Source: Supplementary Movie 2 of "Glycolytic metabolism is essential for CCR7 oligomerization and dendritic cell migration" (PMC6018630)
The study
The authors grow dendritic cells from mouse (C57BL/6) bone marrow, activate them with strong or weak microbial and allergen stimuli, and measure their use of glycolysis and mitochondrial respiration. They also test whether glucose supply and glycolysis bear on cell shape, movement and migration.

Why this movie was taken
It belongs to the live-imaging experiments on glucose supply. Cells were kept in glucose-free medium for 4 h and imaged (Supplementary Movie 1); this movie shows cells from that experiment after 10 mM glucose was added. It is a single grey field, apparently transmitted light, with no fluorescent marker described, taken on a confocal microscope with a 20x objective at 37 °C. The methods give one image every 3 min and 3 h of imaging after an addition; the file has 50 frames. No clock or scale bar is visible in the first and last frames, and the exact delay between adding glucose and the first frame is not stated.

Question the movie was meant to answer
How do the cells' shape and movement behave after glucose is added, and do they change over time?

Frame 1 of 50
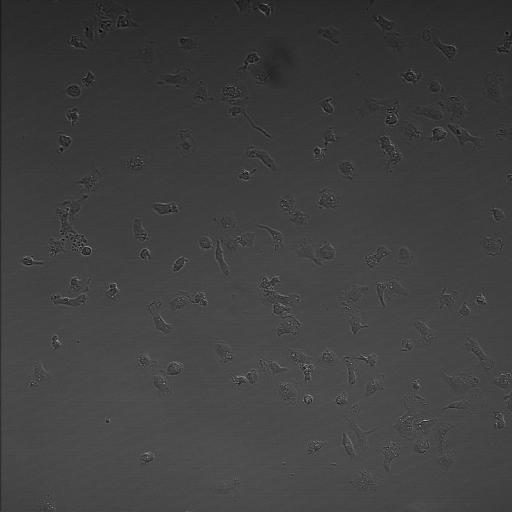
These are dendritic cells grown from mouse bone marrow, sentinel cells that take up antigen and, once activated, migrate to present it to T cells. They change shape by polymerising actin into ruffles, veils and dendrites at the front while myosin contracts the cortex and pulls in the rear, and both processes consume ATP. Glucose entering through transporters feeds glycolysis, which yields ATP quickly in the cytosol; in podocytes, for example, lamellipodial ATP comes mainly from glycolysis while mitochondria sit in the central cell body (PMC4683464). Mitochondria can also burn other fuels, such as glutamine or fatty acids. After 4 h without glucose, these cells have been given 10 mM, so the movie asks whether restored supply changes their shape and movement.

At this point the population is mixed. Some cells are compact and round, while others are spread thin and granular or elongated with tapered ends, and one trails a long, narrow process. Several sit in small contact groups. The authors' glucose-free movie shows this same field before the addition: there nearly half of the cell outlines are round, against about a fifth in the opening frames here, so starvation had not rounded every cell and many have already spread. The long process stood in the same place at the end of that recording, so it predates glucose. The delay after addition is unknown, and one frame cannot show who is moving.

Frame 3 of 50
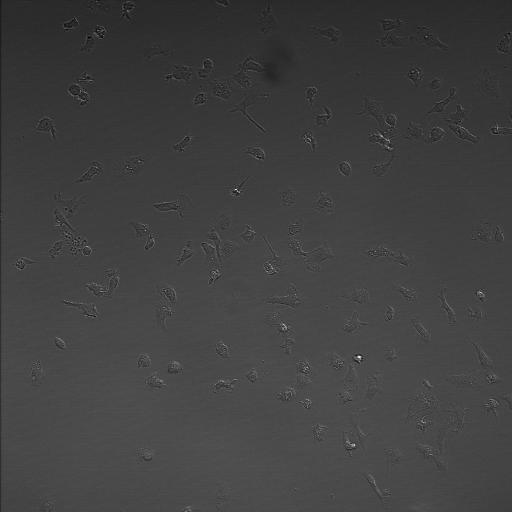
The dendritic cells are already crawling and remodelling: over two intervals (about 6 min at the stated rate) many shift by roughly a body length and change outline. In the centre, a tapered cell moves its body away while its rear stays almost in place, drawn into a thin tail behind a now compact body. The front is therefore advancing faster than the rear lets go, probably because adhesions there persist until myosin contraction or adhesion turnover frees them. The cell with the long process likewise keeps its far end nearly fixed while its body flattens and branches, so a trailing process need not mean a moving cell.

Nearby, a stack of touching cells has rearranged and partly dispersed, so some contacts are brief. Other cells barely move, including several rounded ones and the granular group. Across the field, over a third of the cell-covered area changes from one image to the next, about twice as much as at the end of the glucose-free movie of this field. That jump fits restored ATP supply driving actin and myosin, although handling and the medium addition are not controlled for. The population's mix of shapes has not clearly shifted within these frames.

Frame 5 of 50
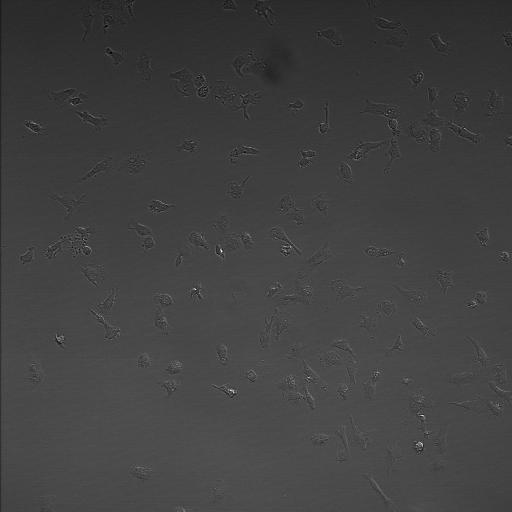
The dendritic cells are cycling rapidly between extending and withdrawing processes, rather than settling into one shape. The cell whose long process had stayed anchored has pulled most of it in by the next image, and then holds a short, branched outline in about the same place. Such quick loss fits release of the far adhesion followed by actomyosin recoil. A cell nearby does the opposite, rounding up and leaving a thin, straight tail as its body moves off.

The central tailed cell qualifies my earlier reading: its tail is gone one image later, and what is probably the same cell lies back toward the old tail end. It may have reversed, or the anchored tail may have drawn the body back, so protrusion and net migration are separable.

The granular group and a few compact cells stay put, so motility remains uneven. The mix of shapes shows no clear shift over these roughly 6 min, and so no evident progressive glucose response yet.

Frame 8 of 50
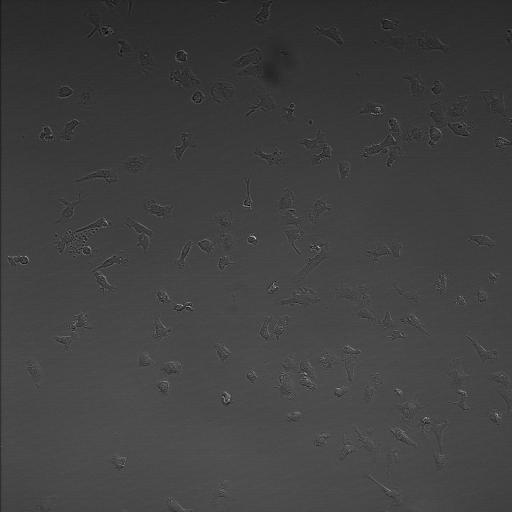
The dendritic cells are still spreading and rounding without settling into one shape, but individual cells run on different timescales. A bipolar cell low in the field draws in its long process and rounds up almost in place over about 9 min, as expected if its adhesions weaken while cortical contraction continues. Near the far right edge, what is probably one cell goes from spread to compact to irregular again, so rounding here can be reversible and need not mean energy failure or death.

Some anchors last longer than the quick retractions I described: one elongated cell holds its tapered rear nearly fixed throughout while its front broadens. Another compacts and swings about a nearly fixed tail tip, another sign that shape change can exceed net travel.

The granular group stays put as an elongated neighbour stretches alongside it, while a touching pair elsewhere separates. Movement remains uneven, and the mix of shapes shows no clear trend attributable to glucose.

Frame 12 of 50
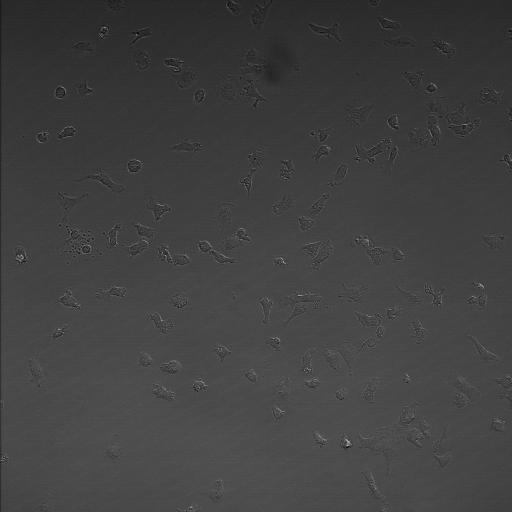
The dendritic cells keep crawling by short, individual bouts of protrusion and contraction. Over these 12 min or so, a touching pair near the middle separates, and one partner probably moves under a long, stationary neighbour, spreads and stays beside it for several images. The stack of cells below disperses, so contacts here last minutes and are readily exchanged. What looks like one compact, ruffled cell shifts more than a body length without elongating: compact shape need not mean arrest. Low in the field, another cell flattens into a broad, very thin sheet, probably by actin-driven lamellipodial spreading.

Toward the upper left, a spread cell draws in and becomes smoothly round in place. This could be detachment, reversible contraction or mitotic rounding; later frames may decide. The granular "group" now looks like loose remnants of a dead cell: its small bodies have spread apart around one round cell, with clear gaps between them, and a blebbing, fragmenting body occupied this spot at the end of the glucose-free movie. Its elongated neighbour has left. Fixed tails persist elsewhere. The mix of shapes shows no clear trend, but slightly less of the cell area now changes per image than in the first 18 min, so the opening burst of movement is beginning to settle.

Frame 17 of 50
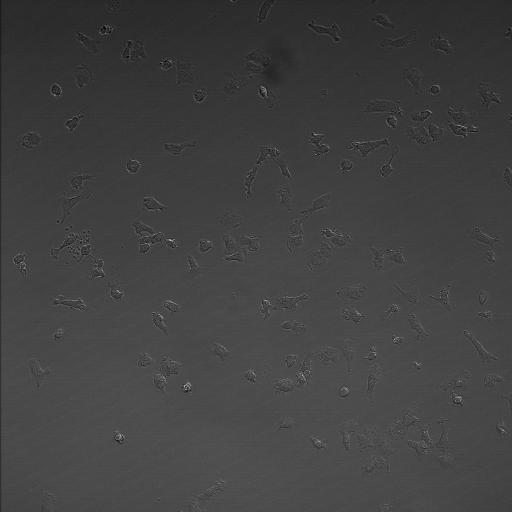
The dendritic cells continue to reshape individually over about 15 min, even though immediate neighbours share the same medium. In the lower right centre, one compact cell stays round and almost fixed, while the cell beside it alternates between spread and narrow, ending with a drawn-out tail, without travelling far. Bulk glucose supply alone therefore cannot explain who is active; adhesion, polarity and maturation state probably contribute.

Toward the left, a long cell shortens toward its former thin end, so the end that looks like a tail can become the anchor for the next move. A rounded cell above it re-spreads, whereas the one I suspected of mitotic rounding stays round without dividing. At the granular patch, an elongated cell pushes in among the remnants and another holds a thin process toward the round cell there. The small bodies remain separate and visible, so contact with the debris is clear but uptake is not. The mix of shapes shows no shift, but movement has eased: about 31% of the cell area now changes per image, against 37% in the first 18 min.

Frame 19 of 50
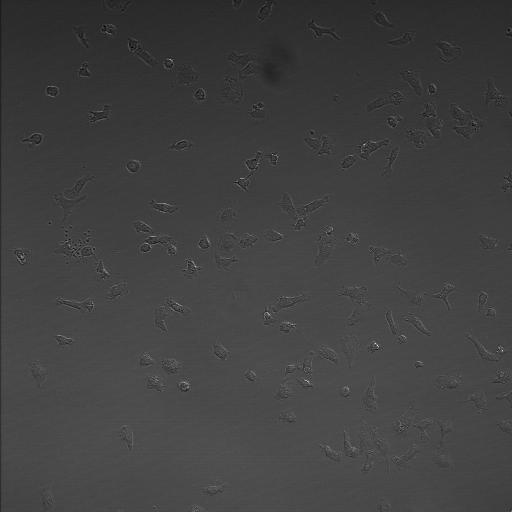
The dendritic cells are still switching between compact and spread states, and an isolated cell low on the left shows it cleanly. It goes from a compact, ruffled body to a thin, flat one within one interval (about 3 min), then narrows into an elongated shape by the next, with little net travel. Spreading probably comes from actin-driven protrusion and new adhesion, and narrowing from contraction along one axis. The opposite occurs in the arch of long cells above the centre, which shorten into compact, ruffled cells, and at the far left, where a spread cell rounds but keeps a short process.

At the granular patch, the cell among the remnants lies lengthwise, then flattens until its outline is hard to follow, while the small bodies stay visible around it. It is probably probing or crawling through the debris; no bulk engulfment is seen. The suspected mitotic cell remains round and undivided. Opposite changes at once still argue against a synchronous glucose response.

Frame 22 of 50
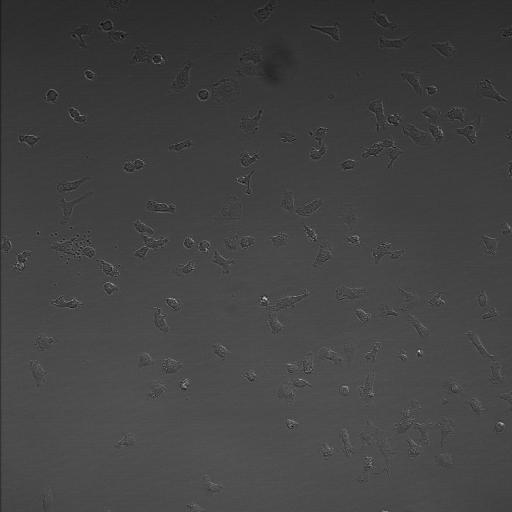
One dendritic cell, or a progenitor in the culture, has probably divided: the smoothly rounded cell left of centre is still single after one interval, becomes elongated after the next, and is now two similar, smaller, touching bodies at the same place. That sequence, within about 6 min, fits cytokinesis, in which an actomyosin ring pinches the cell in two. It appears to be the cell I suspected of mitotic rounding, so "round and undivided" was only an earlier stage, although no DNA marker confirms it. Marrow cultures are known to contain cycling cells, so one division cannot be credited to glucose. A two-lobed cell above it was irregularly spread about 9 min earlier, so contraction explains it better than mitosis.

In the lower right, a cell stretches out a very long process, then loses it within one interval, consistent with rear release and recoil. A three-armed cell nearby narrows, then becomes compact and ruffled. Elsewhere, shapes remain mixed without a clear trend.

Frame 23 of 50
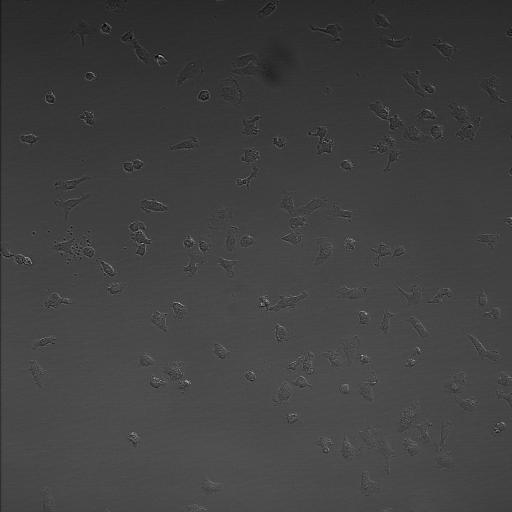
Contacts between the dendritic cells are both forming and breaking within about 3 min, so touching neighbours are not moving as a unit. Near the centre, a cell whose tapered end reached a long neighbour draws that end in and becomes a compact oval apart from it, while a small ruffled cell stays against the neighbour's end. Below and to the left, three separate cells draw closer, and at least two now touch. Such exchange could come from chance encounters or local attraction; this movie cannot distinguish them.

The presumed daughter cells remain two similar, rounded, touching bodies in place, as expected if they have not yet fully re-spread, which strengthens the division reading. The two-lobed cell above them is instead a single irregular, ruffled body, supporting transient contraction rather than mitosis.

Low on the left, an isolated spread cell compacts as others elongate, so the cells do not change shape in step. Any shared effect of glucose therefore lies in how much they move, which is now steadier than in the opening minutes yet still well above the glucose-free movie, rather than in one common shape change.

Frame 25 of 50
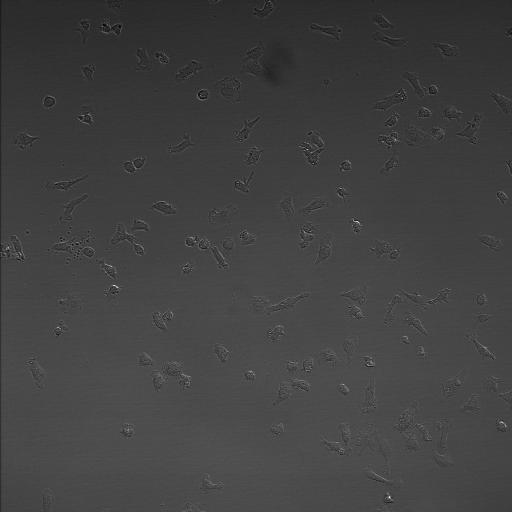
The dendritic cells continue to alternate between contraction and spreading within single intervals, and here contact with a neighbour does not impose a shared state. The small ruffled cell against the long cell near the centre flattens into a thin sheet while staying beside it, probably as new actin-driven protrusions adhere. Just below, the compact oval cell splays into a fan in one image and is compact and ruffled again in the next, with little net travel: a reversible bout rather than a lasting polarity change.

Contact lifetimes also differ. The trio that had drawn together stays clustered for these 6 min or so, whereas a stack left of centre opens as its members spread and separate. The presumed daughters still touch; one looks slightly less round, perhaps starting to re-spread.

In the lower right centre, the compact cell that has stayed round and almost fixed becomes oval in the last image, which may be the start of a second division. At the upper left, a ruffled cell becomes smoothly round, as it has been before; this may be premitotic or only transient rounding. Opposite changes coexist, and the mix of shapes shows no evident trend.

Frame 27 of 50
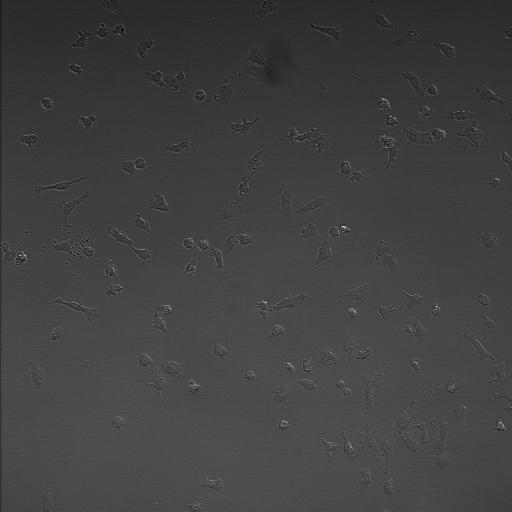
A second cell has probably divided. In the lower right centre, the compact cell that had stayed round and almost fixed, oval one image before, is two-lobed after one interval and two small, similar, touching bodies after the next. Rounding, elongation and splitting in place within about 6 min again fit cytokinesis, though no DNA marker confirms it. Two divisions in one field suggest that part of this marrow culture is still cycling; proliferating immature dendritic cells are known in such cultures (PMC13259754).

Elsewhere the dendritic cells exchange partners through short crawls. In the upper middle, a compact clump opens into three separate cells in one image and is joined again as a chain in the next, so separation need not mean lasting departure. Just below, a cell leaves its stacked neighbour and travels while fairly compact, as a small ruffled cell shifts toward it; they now touch.

The small cell flattened against the long central cell contracts again within one interval, still in contact, so its sheet was a passing lamellipodial bout. Low on the left, a thin spread cell narrows into a long bipolar shape.

The earlier presumed daughters still touch; one is round and the other slightly tapered. The round upper-left cell is undivided and slightly less smooth, which leans toward transient rounding. No population-wide trend is evident over these minutes.

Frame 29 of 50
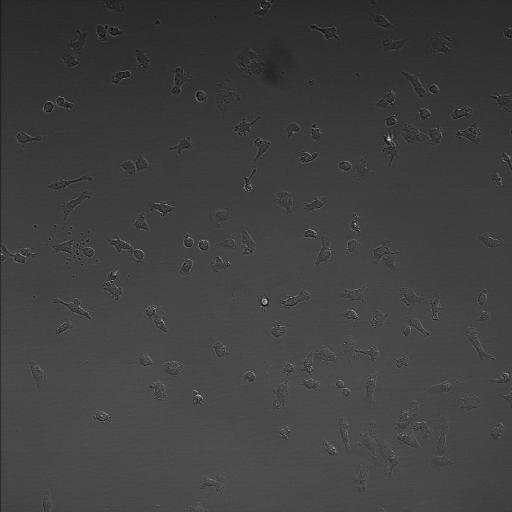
One dendritic cell is losing much of its hold on the substrate: the small ruffled cell beside the long central cell breaks contact, then contracts within one interval into a bright, compact body with fine radiating spikes. The brightness fits a thick, raised cell, and the spikes are probably retraction fibres or filopodia. This could be another reversible bout, detachment or early death. Its former partner shortens and broadens but stays spread.

The chain in the upper middle has come apart again, and this time its three cells stay separate for both images. The pair below also parts, the lower cell keeping a thin tail toward its old partner, probably where adhesion persists.

One presumed daughter is now angular rather than round, clearer evidence that post-division re-spreading has begun, though its sister still touches it. Meanwhile, a narrow cell at the upper right flattens into a broad sheet, and two round cells left of centre stay almost fixed. No population-wide trend in glucose is evident.

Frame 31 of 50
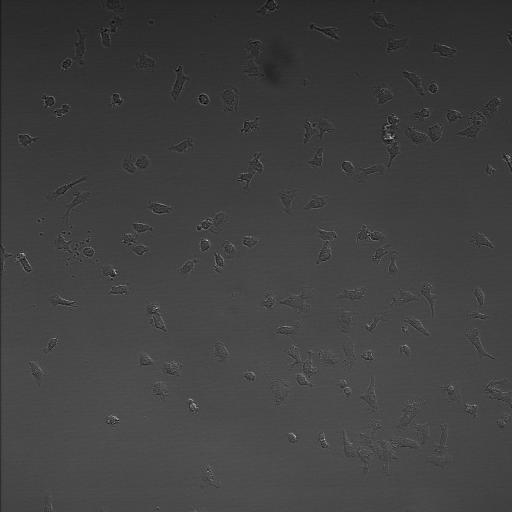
The bright, spiky dendritic cell near the centre was in a reversible contraction: one interval (about 3 min) later it is flat and spread, touching its former partner's tapered end, and it then draws into a small ruffled body beside it. Such fast recovery argues against the detachment or early death I raised. It probably kept some adhesions, perhaps through the spikes, from which actin protrusion could resume. Its partner meanwhile fans out on the far side while its narrow end still points toward the cell, as if one end stays anchored.

Two tailed cells in the upper middle converge over both intervals, shorten their tails and now touch. Left of centre, one of the two nearly fixed round cells has probably moved to a flat neighbour and become ruffled, so a resting cell can become active. The presumed daughters still touch; now the other one looks more spread, so re-spreading is not steady. No population-wide trend with time in glucose is evident.

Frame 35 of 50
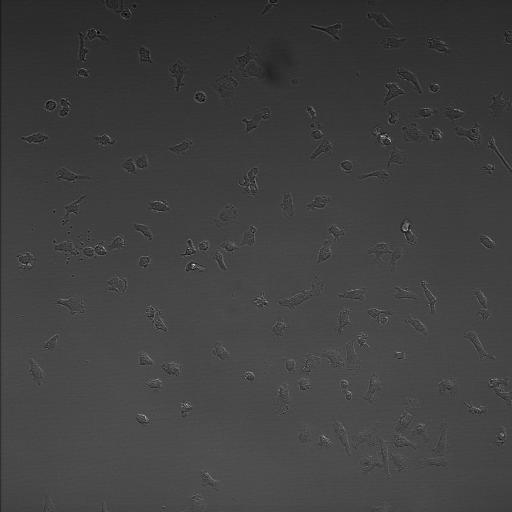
The dendritic cells keep combining local shape cycles with occasional directed crawling. The small ruffled cell near the centre elongates against its long partner, breaks contact within about 6 min and ends compact and spiky again. Its partner stretches out the opposite way. The return of this state in a recovered cell supports a contractile phase, with spikes probably marking residual adhesions or filopodia.

To the upper right of this pair, a thick, compact cell emerges from a small stack and travels about a body length in 6 min, leaving flat neighbours behind. High contrast therefore need not mean dying. At the far right edge, an elongated cell cut off by the field moves farther into view and shows a very long, straight process.

The first presumed daughters are both angular yet still touch about 39 min after separating, consistent with gradual re-spreading. In the second pair, one cell stretches out and draws back within about 6 min without losing touch with the other. At the granular patch, a cell that was spread just below the round cell crawls up beside it and rounds, so this new neighbour arrived rather than arose by division. No population-wide trend is evident over these minutes.

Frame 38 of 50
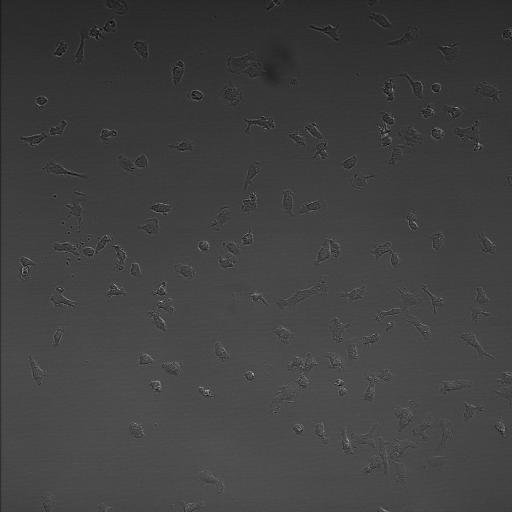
Dendritic cells here migrate in more than one style. Low on the left, a compact, ruffled cell advances through all three intervals (about 9 min), covering more than a body length without drawing out a tail. That suggests contraction-assisted crawling with weak or short-lived adhesions. Farther up, one cell leaves its round partner and comes to rest against an elongated cell below.

Other cells mainly cycle in place. Below the long central cell, neighbouring cells spread into very thin sheets about 6 min in, then narrow or become ruffled within one interval. This could be coincidence or contact-triggered protrusion. The small spiky cell stays compact for one interval, then extends a process toward its former partner without rejoining it, supporting a reversible contractile state.

The presumed daughters still touch, one now broader. At the granular patch, the cell that had arrived flattens and then elongates while the original round cell stays round and in place, so the two behave independently. No population-wide trend is evident over these minutes.

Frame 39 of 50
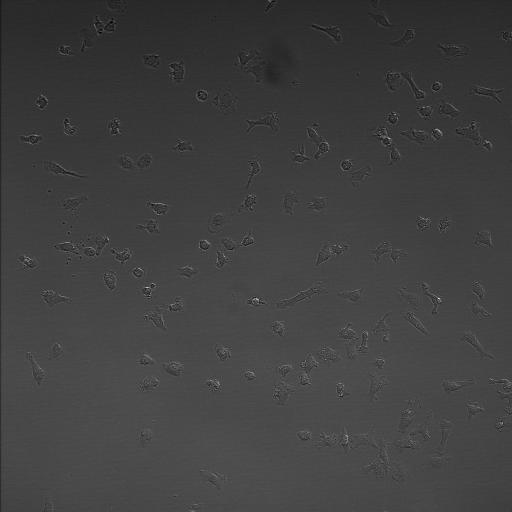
The dendritic cells keep switching between contraction and spreading within one interval (about 3 min), mostly with little net travel. The small spiky cell near the centre has withdrawn the process it sent toward its former partner and is a thick, bright body with a short taper at each end. That protrusion may have been only a probing bout, perhaps because it failed to make lasting adhesions.

Low on the left, a compact cell instead flattens to about twice its breadth, while at the upper right a thin sheet narrows into a bipolar shape and an angular cell right of centre becomes smoothly round. The last could be transient contraction or premitotic rounding.

Contacts also turn over: the stack left of centre loosens as its top cell moves off. The first presumed daughters barely touch and are both oval, with granular bodies and weaker bright rims, which fits continued flattening onto the substrate as they separate. No population-wide trend is evident over this interval.

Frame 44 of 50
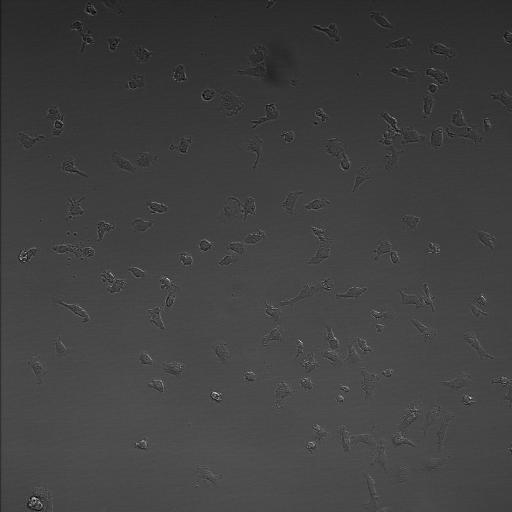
The dendritic cells keep cycling between contraction and spreading, and the small spiky cell near the centre now rejoins its former partner. It crawls back to the partner's tapered end as a thick, bright body, touches it after about 9 min, then flattens and stays close. The return could reflect chance or local attraction.

An isolated cell low in the field goes from thin to compact, thin, then compact again within about 15 min. With no visible neighbour touching it, contact cannot be required for this cycle. Left of centre, a chain of three cells loosens and re-forms within about 9 min.

One presumed daughter is now elongated and its sister irregular, consistent with resumed polarity after division. At the granular patch, fewer remnants now lie outside the elongated cell that sits among them. Uptake would explain this, and dendritic cells in other work engulf apoptotic cells, but covering or drifting away is not excluded. At the lower left edge, a bright, rounded mass enters the field and meets a broad, flat cell that was already there, so the cell is in contact with it; engulfment is not shown. No population-wide trend is evident over these minutes.

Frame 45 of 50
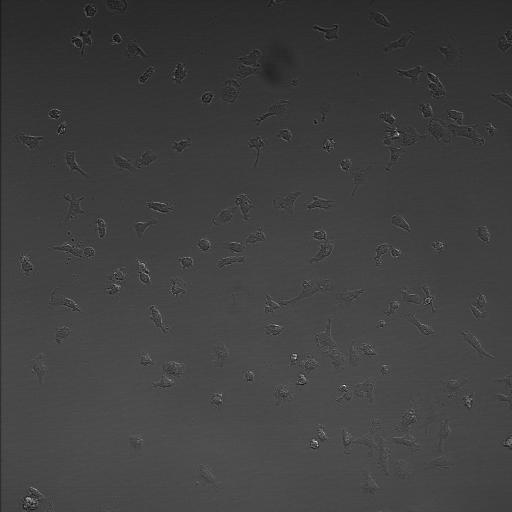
The dendritic cells make opposite shape changes within a single interval (about 3 min), so each appears to run its own contraction cycle. The isolated cell low in the field, compact one image ago, is thin and flat again, extending its repeated cycle without any touching neighbour. A large, thin cell to its upper right instead draws in to a smaller, ruffled body almost in place, and a spread cell below the long central cell narrows to a compact spindle. Actin-driven spreading and myosin-driven contraction probably alternate here without much net travel.

The small cell at the long central cell's tapered end stays in contact and fans out, so their renewed contact outlasts its flattening.

Left of centre, the three-cell chain opens. One member probably reached a neighbour to form a two-lobed pair; that neighbour was elongated, not rounded, which makes division less likely. No population-wide glucose trend is evident.

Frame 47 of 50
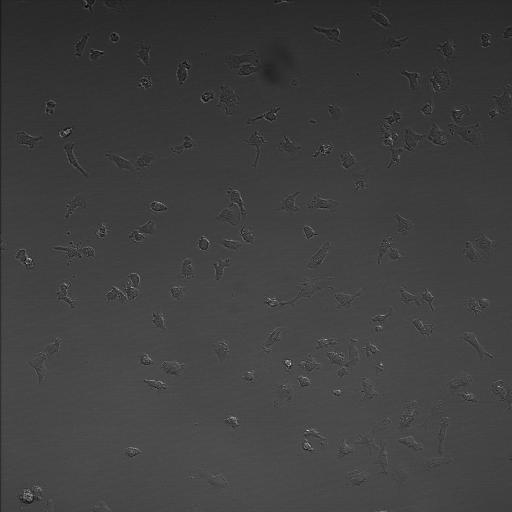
The dendritic cells show sustained crawling alongside in-place cycling, with travel still fast late in the recording. At the right, a compact cell probably moves about two body lengths over both intervals (about 6 min) to a neighbour, and both are broad and thin by the time they meet. That could be contact-triggered protrusion, or two independent spreading bouts. Low in the field, another compact cell also advances through both intervals without a visible tail.

The small cell near the centre contracts away from its partner's tapered end, then touches it again one interval later, so this contact is repeatedly made and broken rather than stably adhesive. Below, a cell loses its long process within one interval, probably by release and recoil, and is next elongated across its former axis, suggesting its polarity was reset.

Left of centre, the two-lobed pair probably separates, one cell joining the cluster beside it. The isolated cell low in the field compacts again. No population-wide glucose trend is evident.

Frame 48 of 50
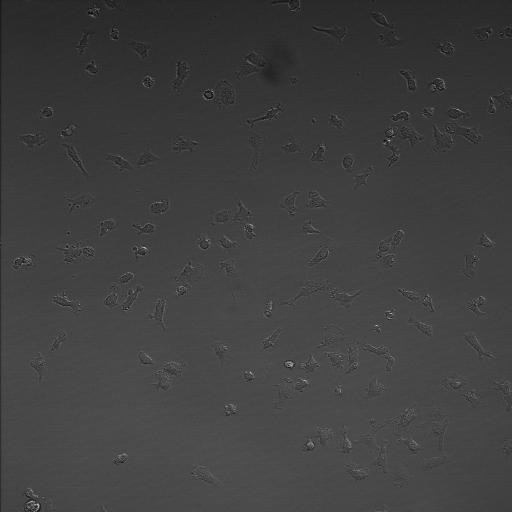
The dendritic cells keep exchanging contacts, and spreading at an encounter does not lead to lasting attachment. At the right, the two cells that were broad and thin when they met have narrowed and parted within one interval (about 3 min). Their shared spreading and contraction could be contact-triggered or coincidental. In the lower left, a tapered compact cell instead reaches a flat neighbour and becomes thin beside it, so the same pairing of contact and spreading recurs, without proving cause.

The small cell near the centre breaks away from its partner's tapered end once more and is compact, while the partner stays extended, so their association remains intermittent. Left of centre, the three-cell cluster separates as one member elongates.

Two isolated compact cells low in the field each shift by roughly a body length without visible tails, as expected if their rear adhesions release readily. At the upper right, a large spread cell draws into a round, ruffled body. No population-wide glucose trend is evident.

